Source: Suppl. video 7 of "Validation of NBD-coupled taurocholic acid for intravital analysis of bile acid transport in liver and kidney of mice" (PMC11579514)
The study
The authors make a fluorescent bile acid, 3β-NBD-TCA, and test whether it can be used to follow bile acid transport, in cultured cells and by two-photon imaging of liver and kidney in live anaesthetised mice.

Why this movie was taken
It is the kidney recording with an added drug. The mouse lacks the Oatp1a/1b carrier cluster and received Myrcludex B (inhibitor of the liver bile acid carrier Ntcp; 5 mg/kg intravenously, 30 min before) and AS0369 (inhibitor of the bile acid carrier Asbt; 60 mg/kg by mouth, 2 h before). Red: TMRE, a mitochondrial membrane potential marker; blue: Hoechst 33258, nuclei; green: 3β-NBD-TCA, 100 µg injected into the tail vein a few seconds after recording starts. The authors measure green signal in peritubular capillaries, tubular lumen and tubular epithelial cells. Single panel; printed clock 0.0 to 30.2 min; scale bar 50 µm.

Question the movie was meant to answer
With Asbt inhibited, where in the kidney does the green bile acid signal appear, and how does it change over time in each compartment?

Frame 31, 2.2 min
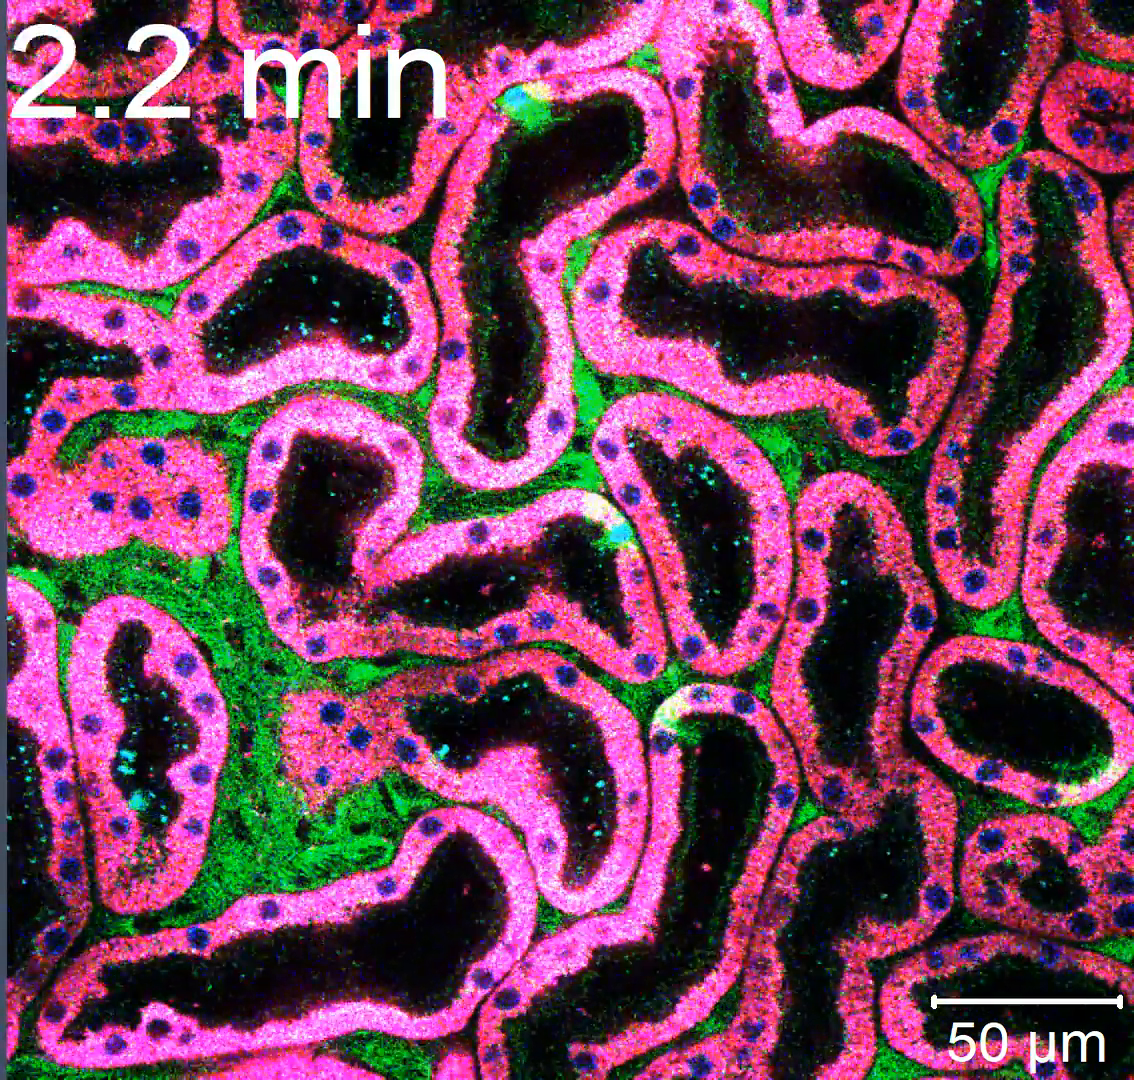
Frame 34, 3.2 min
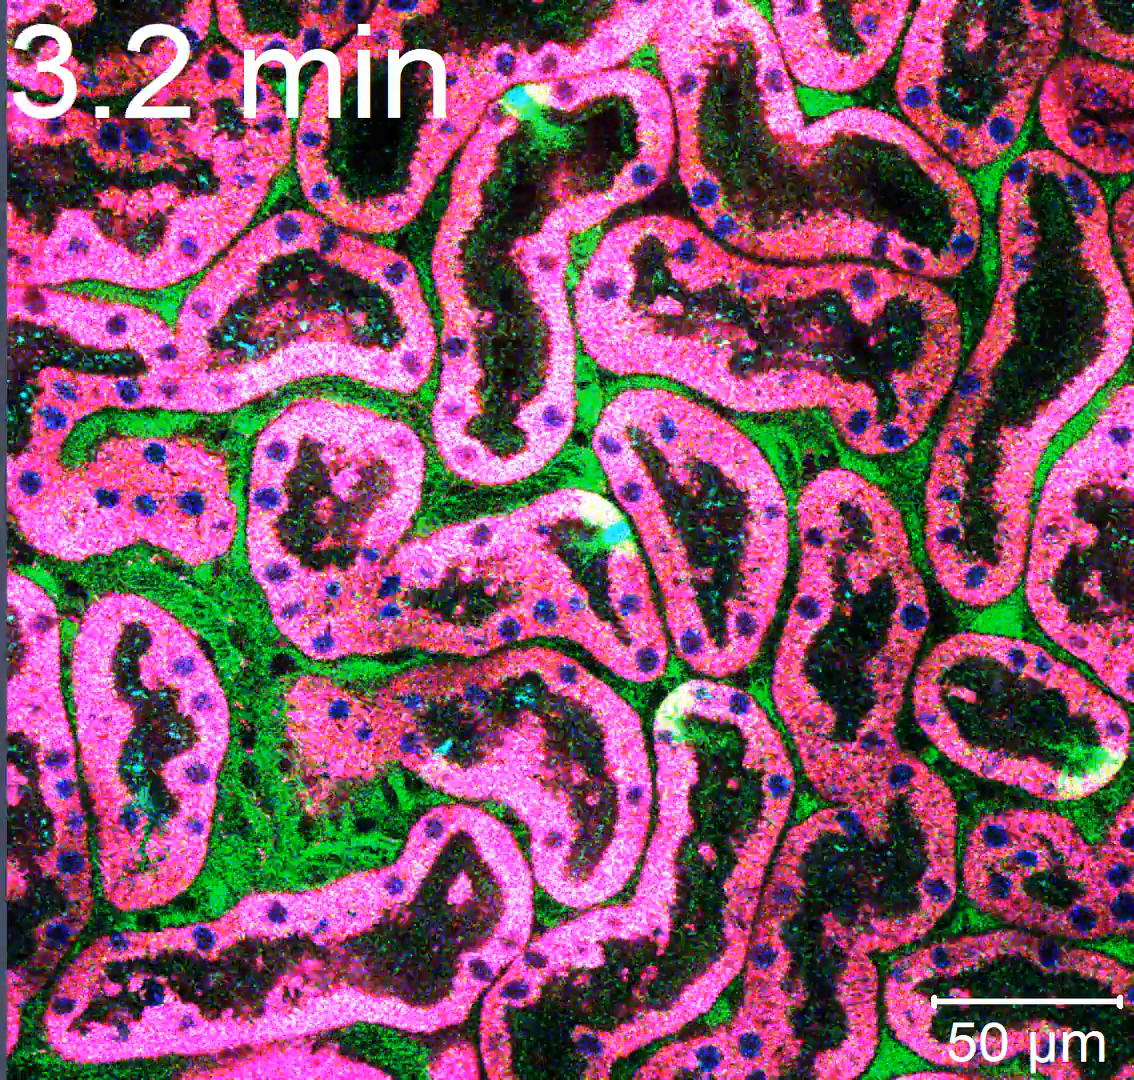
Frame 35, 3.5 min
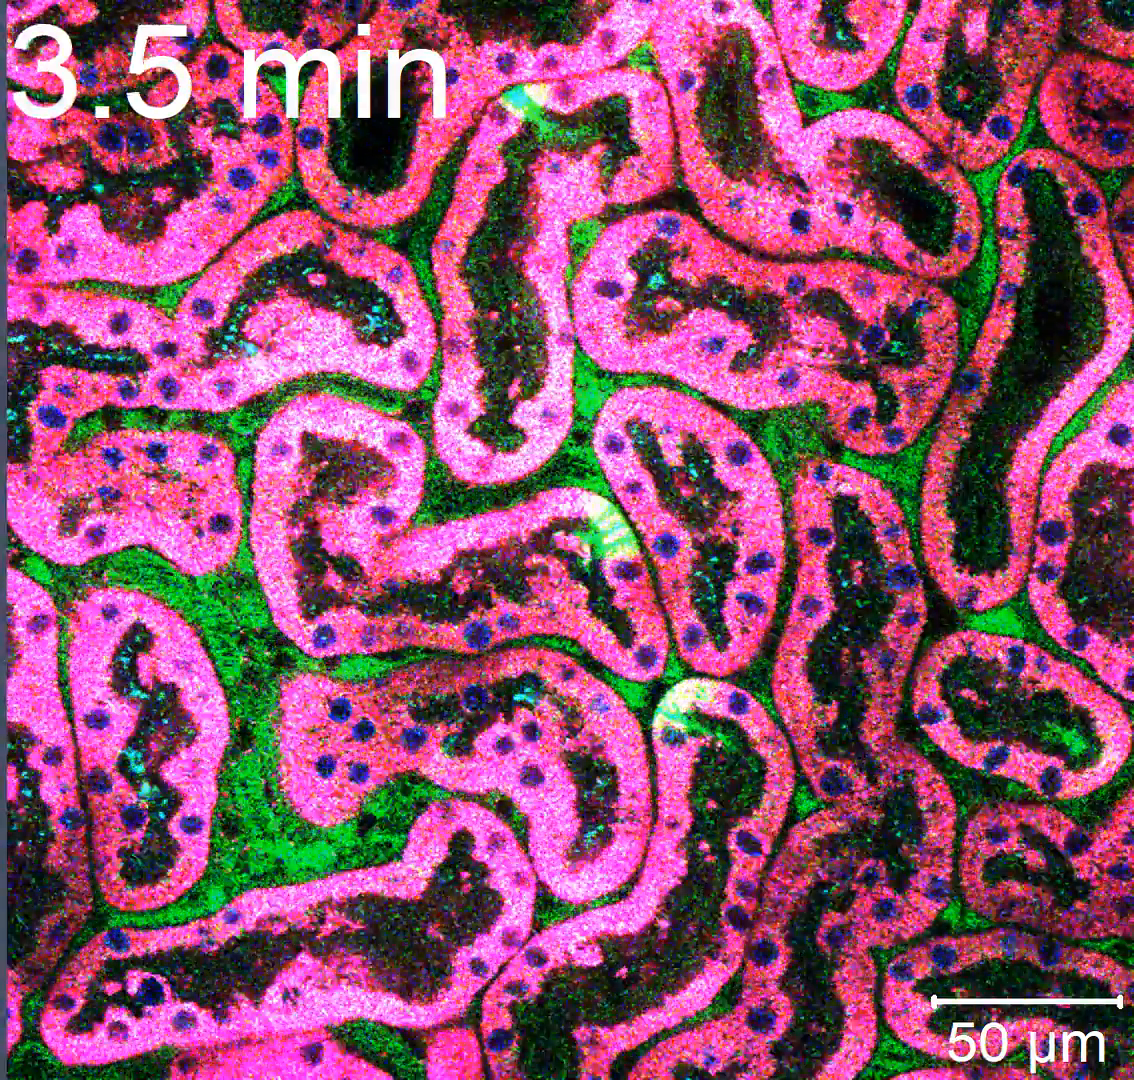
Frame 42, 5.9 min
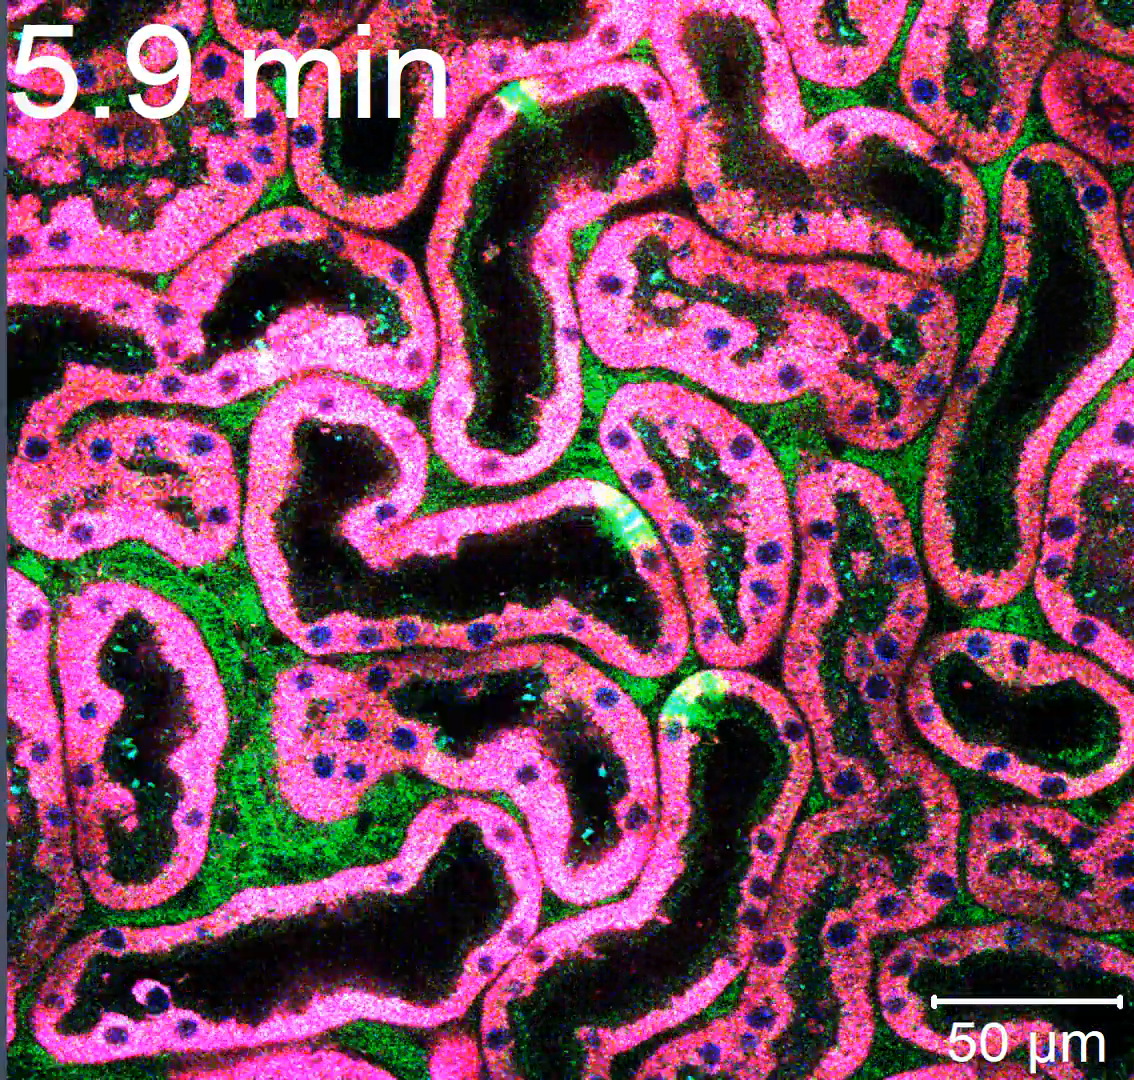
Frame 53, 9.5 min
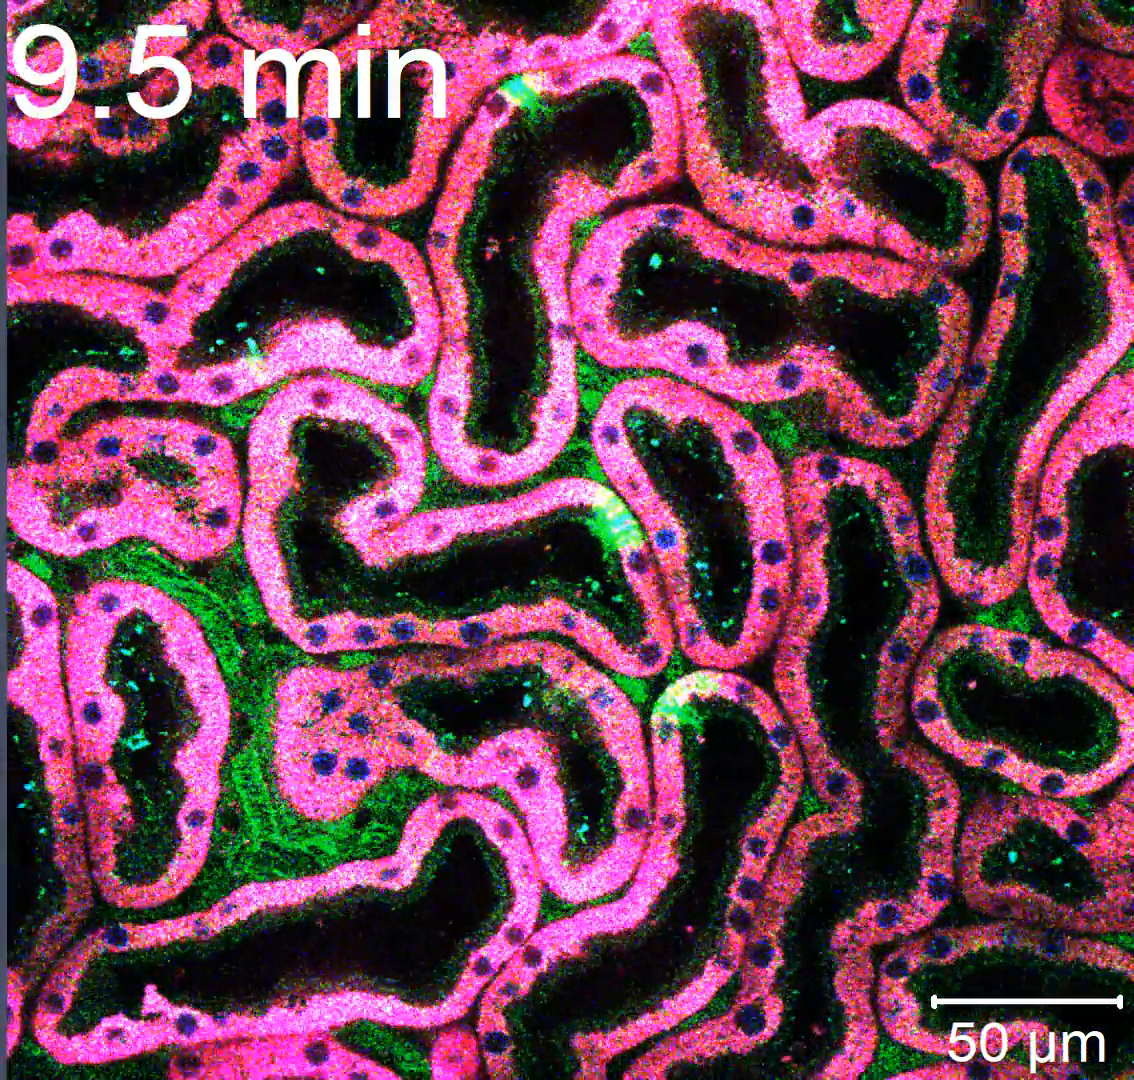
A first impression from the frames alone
Reversible tubule closure, with reopening one tubule at a time. Seen: lumens narrow from about 2.2 to 3.5 min, stay nearly closed until about 4 min, then reopen separately between about 4.2 and 6.9 min; TMRE persists. Established: proximal lumens are held open by filtrate pressure and flow. Inference: filtration probably fell for 2 to 4 min and returned nephron by nephron, as afferent arterioles or flow recovered at different times. The companion recording without the Asbt inhibitor shows no such collapse, so an effect of bolus, drug, blood pressure or anaesthesia in this animal is unresolved. It also means bile acid delivery was interrupted during the early phase of the uptake curve.

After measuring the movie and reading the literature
Kidney tubules narrow together, reopen at different times
In one mouse kidney, 16 of 17 measured tubule regions narrowed within about 40 seconds of each other some three minutes after a fluorescent bile acid was injected, then reopened at different times over nearly three minutes, and this coincides with an early bump in the paper's own "luminal border" curve.

Filtered fluid holds proximal tubules open. Here it seems to go missing for a few minutes, but filtration itself was not measured: there is no pressure, glomerulus or inert tracer, and the one test of capillary flow found no stop.

What is seen is firm. Lumens are stable until about 2 min. Then 16 of 17 measured regions narrow, to 0.16-0.69 of starting area, with half-closure at 2.9-3.6 min. Reopening is not in step: half-recovery falls at seven times from 4.2 to 6.9 min, one to three regions each, and in 13 of 16 a large part of the area returns within 20 s; three recover gradually, and one (region 10) stays near 0.7 at 10.5 min. The single tubule visible as two regions opens as a unit, while touching neighbours stay narrowed. One slender tubule stays open. TMRE persists.

Focus did move. A plane step at frames 34-35 changes some measured areas, and overlap of the interstitium was falling before it. But 14 of 16 regions reach half-closure before the step, the step does not reverse, and lumens still reopen, at different times. In two tubules extra nuclei appear in the middle while narrowed and leave on opening, suggesting flattening. Outer outlines hardly shrink, so swelling may contribute.

The first reader's reading, a fall in filtration with recovery nephron by nephron, remains the best explanation at about 0.6. The open slender tubule agrees: its luminal green plateaus, then halves as the others reopen, more than plasma falls, though this is one tubule. "Nephron by nephron" is inferred, since loops were not traced. Cause is open. Neither other kidney movie shows the event, one animal each, so no drug effect can be claimed.

The practical point concerns Fig. 9C. The text never mentions closure and the stills step from 2.2 to 15.2 min, but the luminal-border curve has a hump near 4-5 min that Fig. 7B lacks. A fixed lumen mask on this movie gives that hump, 11 to 62 to 22, and red rises with it: cells entered the mask. In pixels still open a peak of 45 remains, which may be concentrated tracer or haze. So part of the early hump is probably geometry. The paper's conclusion that AS0369 blocks uptake into cells is not overturned; interrupted delivery is possible but unmeasured.

Narrowing in injured kidneys is known. A clean reversible episode was not found in open papers, and classic micropuncture literature was not reachable: a new case of a known kind.

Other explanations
1. Plane shift alone, about 0.08. FOR: 13 px total drift with a step at frames 34-35; texture correlation 0.35 there; interstitial overlap (IoU) already down from 0.90 to 0.62 at frame 34, before the step; two regions reach half-closure only at the step. AGAINST: 14 of 16 reach it before; 0.91-0.93 of interstitium pixels persist at frames 33-34; the step is not reversed (0.79 kept at frame 60) yet lumens reopen, at seven different times. A contribution is certain.
2. Epithelial swelling without loss of flow (osmotic, bile acid or ischaemic), about 0.15. FOR: cell layer thickens, outlines hardly shrink, capillary flow stop not shown. AGAINST: large one-step reopening in 13 of 16, extra nuclei in plane, TMRE kept.
3. Pressure or movement of kidney or pedicle squeezing tubules directly, about 0.12. FOR: plane step. AGAINST: narrowing begins (2.2-2.5 min) before it; staggered recovery. If it acted by reducing filtration it belongs to the best explanation.
4. Display, splice or noise artefact, below 0.02. The change differs per tubule and both other movies are flat.

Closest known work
Nearest opened: PMC8050301, two-photon imaging of rat kidney after severe ischaemia: within 10 min of reperfusion lumens narrowed, 30-40% of imaged tubules blocked, with intermittent retrograde flow during further narrowing. Same: many tubules narrow in vivo. Differs: clamp injury, actin loss and debris. Left as new: a clean episode reversing in minutes without a clamp, with reopening at different times.
PMC4796227 (opened): septic rat cortex, lumens compressed by swelling from 1 h, progressive to 6 h.
PMC8210690, PMC8988037, PMC12657750 (opened by keyword): no reversible closure in the passages returned.
PMC10620968 (abstract only): neighbouring nephrons have separate but coupled arteriolar control; a possible reason for staggering.
From memory, not tested: classic micropuncture work in which surface proximal tubules collapse when renal blood flow stops and refill on release.

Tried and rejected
Capillary stasis by texture correlation: no stop found; inconclusive, since no known-stasis positive control exists and frames are 20 s apart at that stage.
Nuclei counts: about 100 to 180 at frame 34, but the detector drifts (45-60 late), so only nuclei seen by eye in two tubules are used.
Interstitial area rises 1.36-fold at frame 34, then falls; it depends on green intensity and cannot measure outer tubule size.
Searches on bile acid hypotension and angiotensin narrowing gave nothing close. A check was an unrelated paper and is not used.

